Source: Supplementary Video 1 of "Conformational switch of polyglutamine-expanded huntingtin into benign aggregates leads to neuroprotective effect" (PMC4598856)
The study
The authors ask whether FKBP12, a peptidyl-prolyl isomerase, affects the aggregation and toxicity of polyglutamine (polyQ) proteins, using purified proteins, N2A cells and C. elegans.

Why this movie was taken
It accompanies the worm motility assay. Transgenic young adult hermaphrodites swim in M9 liquid buffer, filmed with a camera on a stereomicroscope. The view is plain grey-scale transmitted light; no fluorescence is shown. Four panels, labelled in the frames: top left n(Q)19;ctrl, top right n(Q)19;FKBP12, bottom left n(Q)67;ctrl, bottom right n(Q)67;FKBP12. n(Q)19 and n(Q)67 worms express 19 or 67 glutamines fused to CFP in neurons. FKBP12 worms also express FKBP12::mCherry in all neurons; ctrl worms carry the mCherry control vector. In the assay, body bends were counted over 30 s, one bend each time the head crosses the mid-body. No clock or scale bar is visible in the frames supplied, and the real frame interval is not stated.

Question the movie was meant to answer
Does swimming differ among the four strains, according to polyQ length and the presence of neuronal FKBP12?

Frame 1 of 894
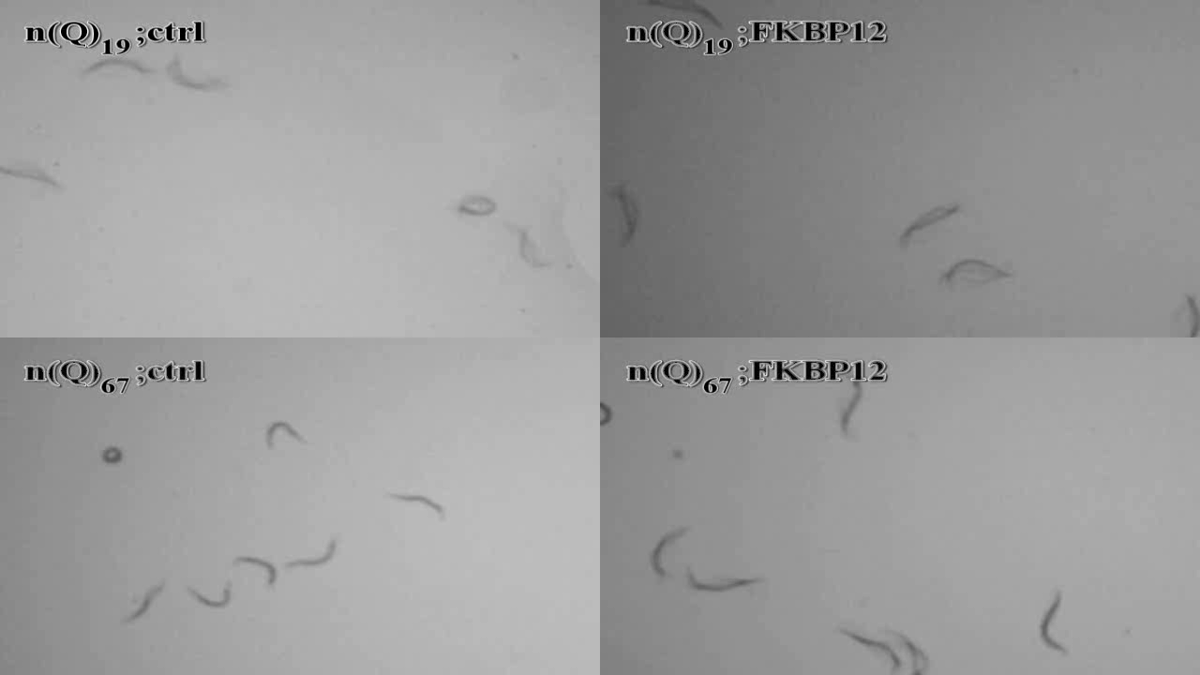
Each panel holds young adult worms thrashing in buffer, a behaviour that puts their motor circuit to work. In wild-type C. elegans, cholinergic motor neurons contract body-wall muscle on one side while GABAergic neurons relax the opposite side. Alternating this dorsoventrally, with proprioceptive feedback, throws the body into C-shaped bends, nearly two per second in healthy adults. Here the polyQ-CFP is made in neurons, so a swimming defect would point first to the nervous system rather than to muscle. Q19 is a short, normally soluble tract; Q67 is long enough to aggregate and impair neurons in other worm studies. The experiment asks whether Q67 slows this rhythm and whether extra neuronal FKBP12, a prolyl isomerase with chaperone-like potential, changes that.

All four strains already adopt bent swimming postures, so Q67 has not abolished the worms' ability to bend. Most Q19 worms, with or without FKBP12, show faint doubled outlines joined near the ends, as if opposite phases of a bend were caught in one image. Q67 control worms are mostly single and crisp, while several Q67;FKBP12 worms have smeared ends. This hints at slower movement in Q67 controls, but exposure and frame blending may differ between panels, and one frame cannot give a bend rate.

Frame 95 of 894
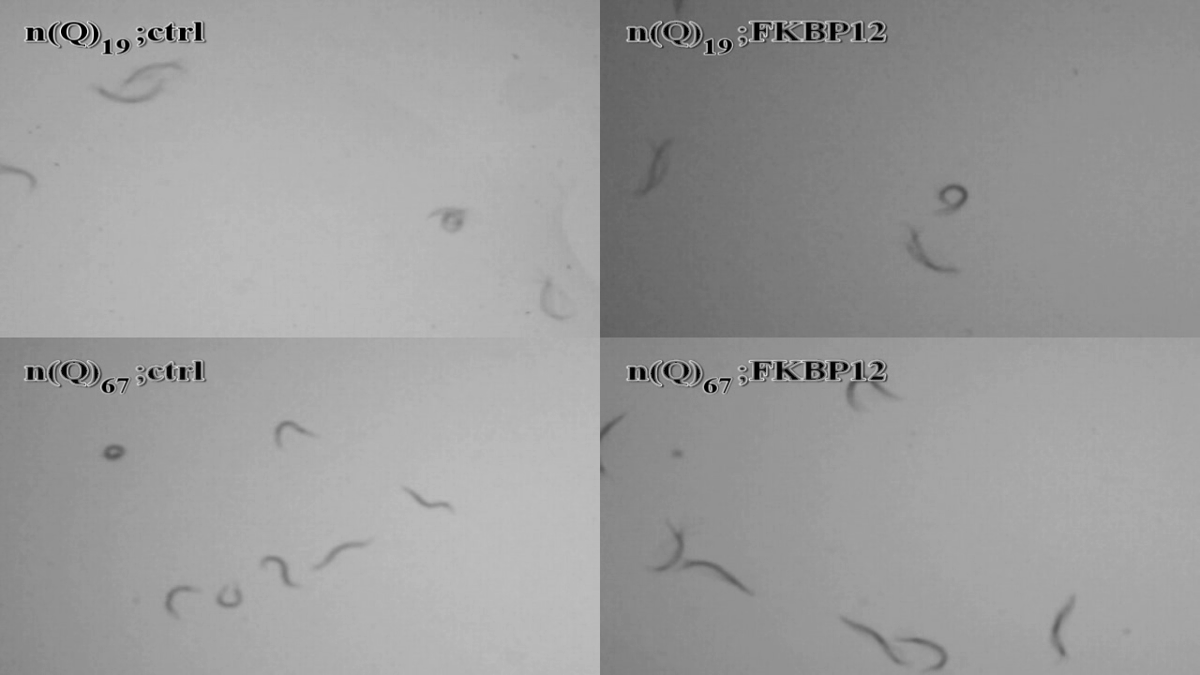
The motor circuits of Q67 control worms alternate slowly or hardly at all, whereas Q67 worms with extra FKBP12 keep reversing their bends. One control worm holds much the same hook throughout, another stays tightly coiled and others reshape gradually. The mid-panel control, however, keeps a shallow, regular rhythm and returns to the same bend about every 38 movie frames. In the FKBP12 panel, the worm lying apart from the others swings through deeper bends about every 30 frames, and the left-hand worm also reverses. Q19 worms that are not coiled need only about 16. This comparison rests on posture, so it supports the earlier hint of slower Q67 controls without relying on blur.

Muscle in the Q67 controls can clearly shorten, since they bend deeply. The weak step is therefore probably the neuronal drive that switches contraction between dorsal and ventral sides. Coiling alone is not the defect: a Q19 control worm also curls into a ring for about 25 frames, opens and coils again. Faster switching with FKBP12 fits preserved neuronal function, but whether it reduces Q67 aggregation or acts otherwise cannot be seen here. Most Q19 worms thrash vigorously with or without it.

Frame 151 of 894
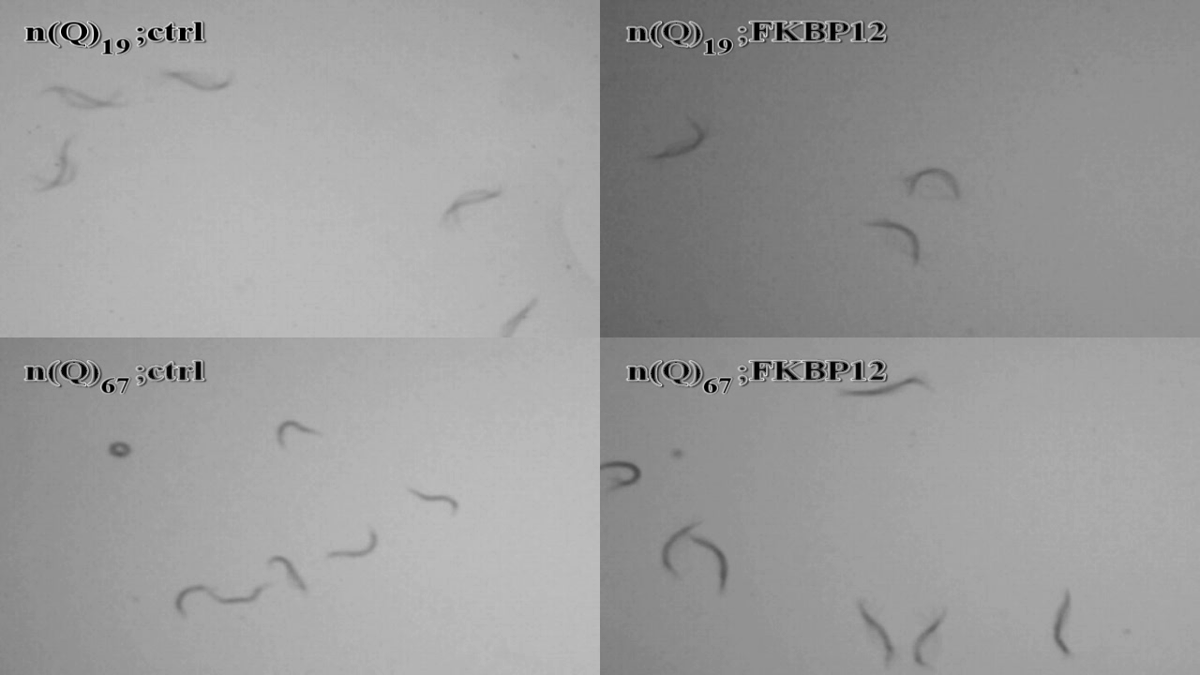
The motor circuit in Q67 worms with extra FKBP12 is still running a repeating dorsoventral rhythm. The worm lying apart passes from one C-bend through the opposite bend and a sigmoid, then returns to the first about every 30 movie frames, and goes through this sequence nearly twice; Q19 worms cycle in about 16. The rhythm varies between animals: the worm entering at the edge looks hooked in the last few samples, so any rescue may be incomplete or uneven.

Among Q67 controls, the mid-panel worm still reverses shallowly every 18 frames or so. The ring-shaped worm opens slowly into a U and then a shallow wave, while the tight coil and the upper hook persist. Their circuits can therefore release a bend and, in one animal, alternate, but they switch late or weakly. Delayed relaxation of the contracted side, through poor GABAergic inhibition, or weak excitation of the other side could each produce this. Ringed Q19 worms reopen within one or a few samples, with or without FKBP12, and keep thrashing, so FKBP12 has no obvious effect on swimming with the short tract.

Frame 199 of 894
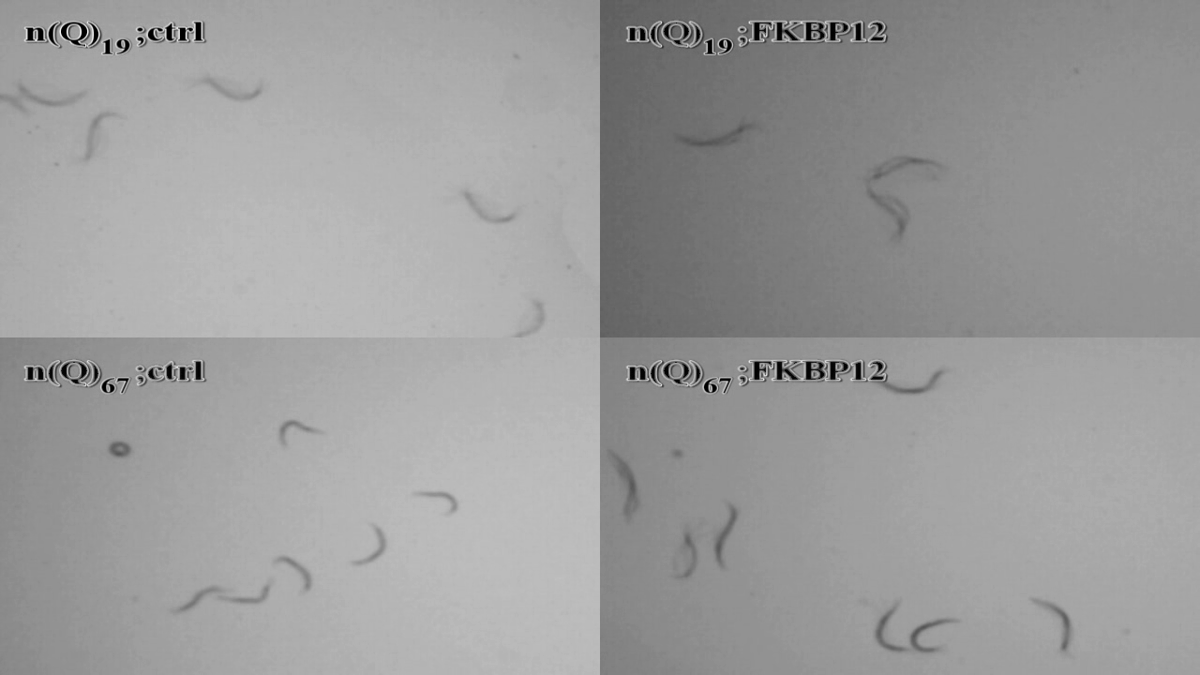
The motor circuit of Q67;FKBP12 worms is driving full dorsoventral reversals in all the animals that can be followed, including the edge worm I flagged as hooked. That worm uncurls and then switches sides repeatedly, so its hook was a transient posture and weakens my suggestion of uneven rescue. Rescue may still be partial in speed: the upper and lone worms take about 26 and 30 movie frames to return to a bend, whereas Q19;FKBP12 worms take about 16.

Q67 controls are not paralysed, but their bends often fail to cross over. The mid-panel worm, which had kept a slow rhythm, now stops alternating: it stays bent to one side and the bend deepens. The worm that earlier uncoiled straightens and then re-bends toward the same side, with no opposite bend seen, while a neighbour shifts between an arch and a sigmoid. The tight coil and upper hook barely change. Contraction can thus be released, so the weak point is probably recruiting the opposite side in time, although persistent bias toward one side would look similar.

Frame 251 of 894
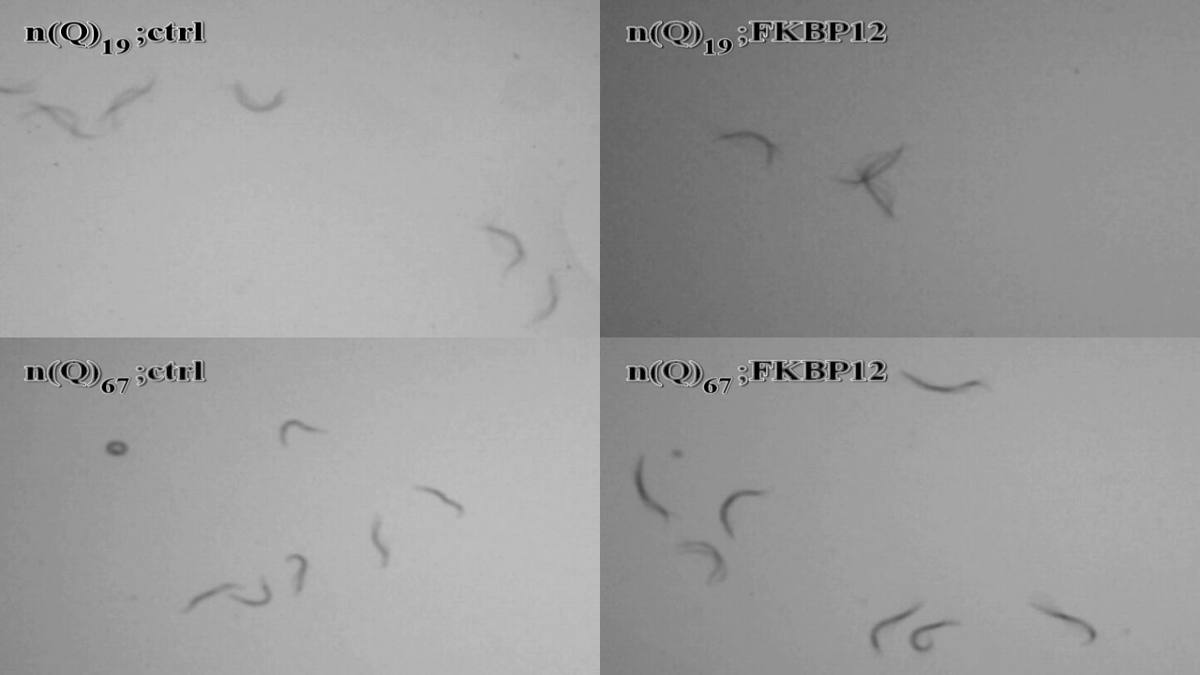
The motor circuit of Q67 controls can recruit the opposite side, but only after a long hold. Two neighbouring worms keep the same bend through most of this interval, then release it near the end: the right-hand one nearly straightens, while the mid-panel worm, held on one side for about 90 movie frames, passes into a shallow sigmoid with part of its body curved the other way. A third first tightens toward its old side and then opens only partly. The tight coil and upper hook persist. This qualifies my earlier crossover failure: in some animals switching looks delayed rather than lost, probably because neuronal drive to the opposite muscles builds slowly.

Most Q67;FKBP12 worms keep reversing, and the upper one repeats bend, opposite bend and sigmoid about every 26 frames. A Q19 control worm flips at every sample and completes a cycle in about 16. The upper FKBP12 worm therefore runs at nearly two-thirds of that rate, consistent with strong but incomplete rescue. At the end of the interval the right-hand worm of the lower pair curls one end into a loop, so even with FKBP12 a bend can be held.

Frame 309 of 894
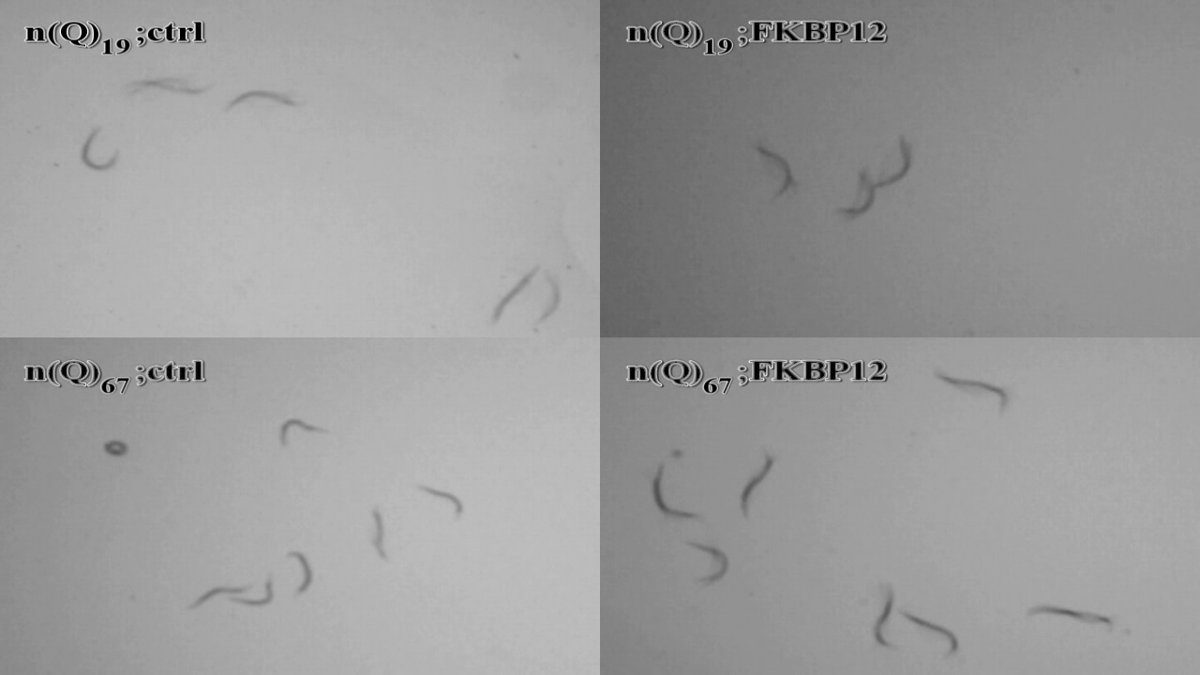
The motor circuit of one Q67 control worm resumes dorsoventral alternation. The mid-panel worm, freed from its long hold, bends shallowly one way, then the other, and flips deeply back within about 12 movie frames before nearly straightening; a full cycle takes about 40. Recruitment of the opposite side can therefore be quick once it starts, so the fault is probably in triggering the switch rather than in a slow build-up of drive, as I suggested. Its neighbour partly opens and re-bends toward the same side, while the tight coil and upper hook persist.

Among Q67;FKBP12 worms, the leftmost returns to the same bend about every 20 frames, not far short of the 16 of Q19 worms, whereas the upper worm keeps its 26-frame sequence. My two-thirds estimate was therefore too general: pace differs between animals. The looped worm of the lower pair uncurls and swims again, so its loop was temporary. Neuronal FKBP12 goes with reliable switching, but these images cannot show whether it acts through less Q67 aggregation.

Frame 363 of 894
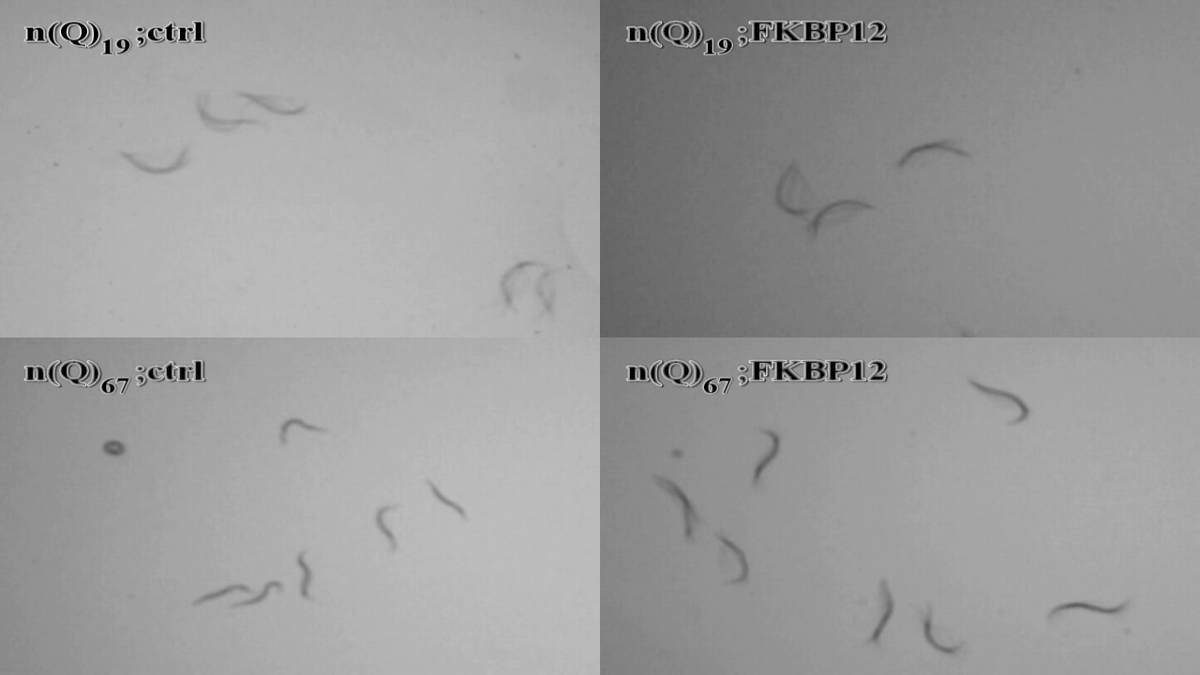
The motor circuits of most Q67;FKBP12 worms keep alternating, each at its own pace. The upper worm again runs through bend, opposite bend and sigmoid twice at about 26 movie frames per sequence, and the lone worm takes nearly 30. The leftmost worm is faster, at roughly 20–24, and the lower pair slower, at about 30 and 36. Freely visible Q19 worms need about 16, so short-tract worms remain faster throughout.

Q67 controls switch later and less fully. The mid-panel worm bends, opens almost straight and then hooks again toward the same side, so its slow rhythm is lopsided, while its right-hand neighbour holds an arch before slowly straightening. In the lower cluster, the right-hand worm crosses to the opposite bend at about frame 323, holds it for some 25 frames and returns. Muscle relaxation is thus followed by contraction of the opposite side only sometimes, which probably reflects faulty triggering of the switch. The upper hook and tight coil persist; an inert animal would look the same as the coil.

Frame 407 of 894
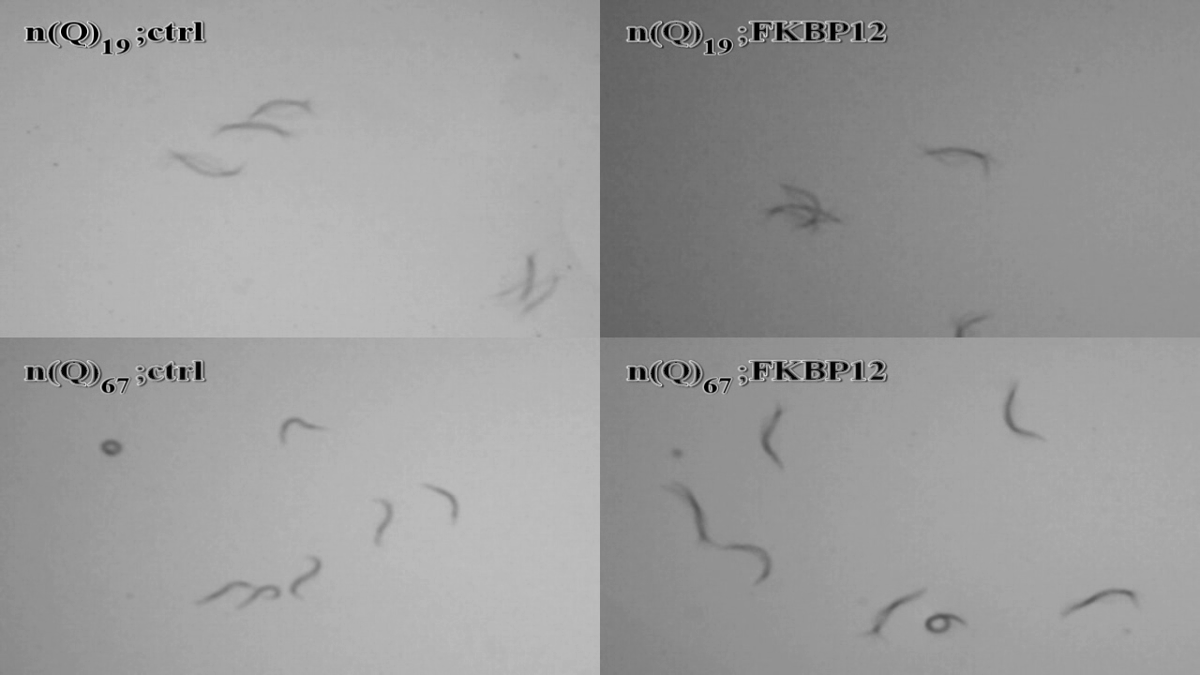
The motor circuit of one Q67;FKBP12 worm stops alternating. The right-hand animal of the lower pair, which had looped briefly before, tightens from an open U into a closed ring and stays coiled at each later sample, while its partner keeps changing its bend. This animal was already the slowest of its panel, and the worm beside the leftmost also holds one side for about three samples before switching. The upper worm still reverses. FKBP12 therefore goes with better switching without making it uniform. The coil probably reflects sustained one-sided drive, though a transient behavioural turn is possible.

Among Q67 controls, the mid-panel worm nearly straightens, re-bends to its old side, then crosses over at the last sample, again fitting unreliable triggering. Its right-hand neighbour bends and holds; the upper hook and tight coil persist. Freely visible Q19 worms, with or without FKBP12, still reverse at every sample, so neuronal FKBP12 alone does not visibly disturb the rhythm.

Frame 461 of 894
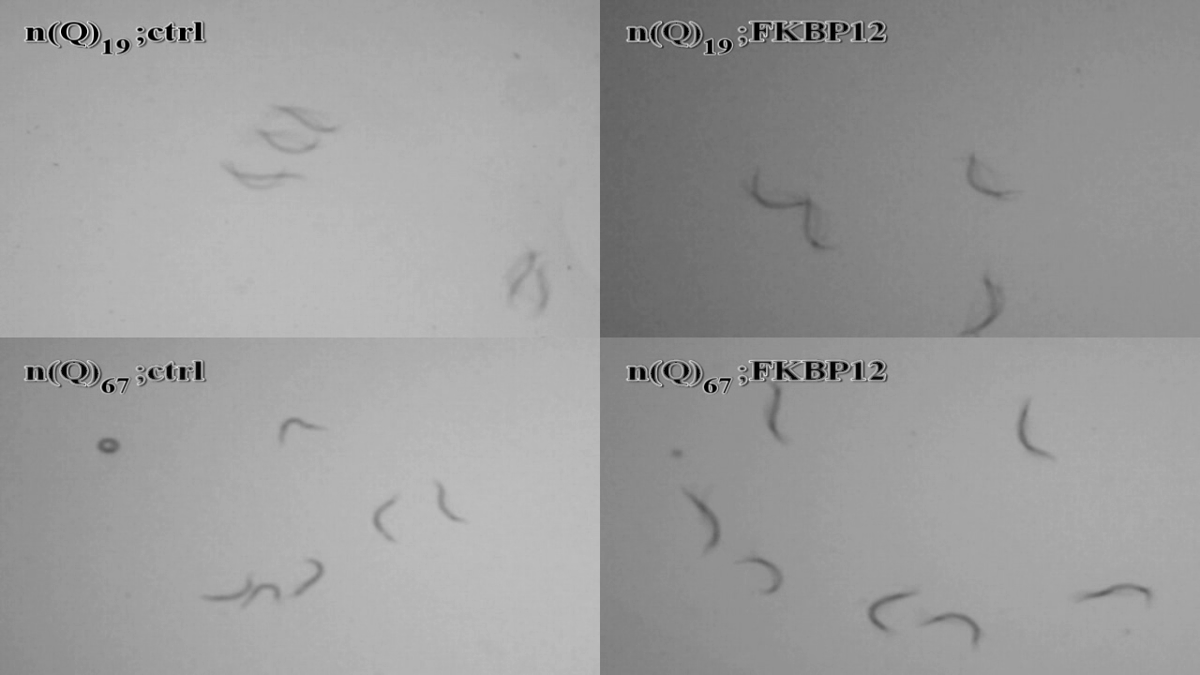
The motor circuit of the coiled Q67;FKBP12 worm releases its one-sided contraction. The ring loosens within a sample, opens into a shallow bend, stays nearly straight for several samples and then arches again. Sustained one-sided drive, which I favoured earlier, now looks less likely than a transient behavioural coil, although the pause before re-bending suggests the rhythm restarts slowly. The two upper worms return to similar postures about every 26 movie frames and the lone right-hand worm about every 30, so most of the panel keeps its pace.

Two Q67 controls, the mid-panel worm and its right-hand neighbour, each hold one bend and then cross over. The mid-panel worm keeps its bend for about 25 frames and begins reversing at one end before the opposite bend takes over its body, as proprioceptive coupling would predict. The neighbour, bent one way for about 50 frames, passes through a sigmoid to a shallow opposite bend. A long hold followed by a switch again fits faulty triggering. The hook and tight coil persist; Q19 worms keep reversing with or without FKBP12.

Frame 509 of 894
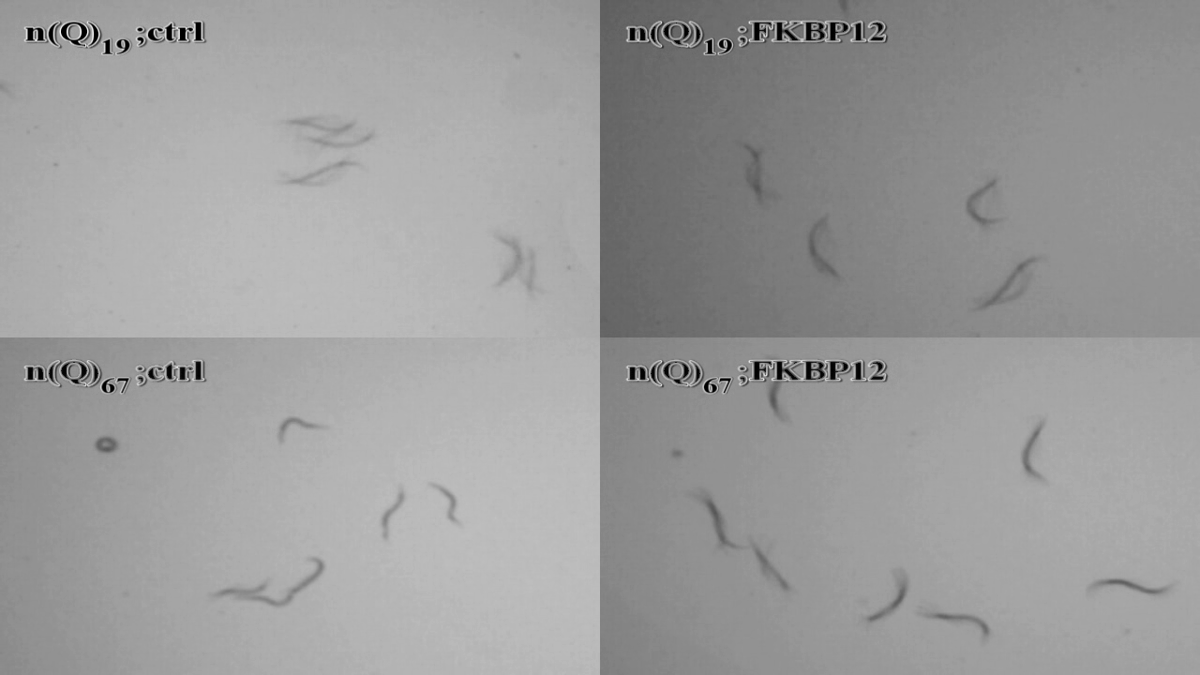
The motor circuit of the mid-panel Q67 control starts a crossover but stalls partway. The worm relaxes its old bend through near-straight within about two samples, then holds a shallow sigmoid for the next four, its two halves curved to opposite sides. Its right-hand neighbour leaves its new bend, straightens and crosses back to its old side, but over about 35 movie frames rather than in a flip. I said switching is quick once it starts; these animals show it can also be slow or incomplete. In wild-type worms, proprioceptive B-type motor neurons are thought to help pass a bend along the body, so slow propagation as well as faulty triggering is plausible. The hook and coil persist.

The two upper Q67;FKBP12 worms complete their sequence about twice, out of phase with each other, so each probably generates its own rhythm. The formerly coiled worm again arches about every 25 frames, shallowly, which supports a transient coil. The lone right-hand worm keeps its slower pace of about 30, and the leftmost its faster one of about 20–22, so pace varies between animals more than within them. Q19;FKBP12 worms flip at nearly every sample.

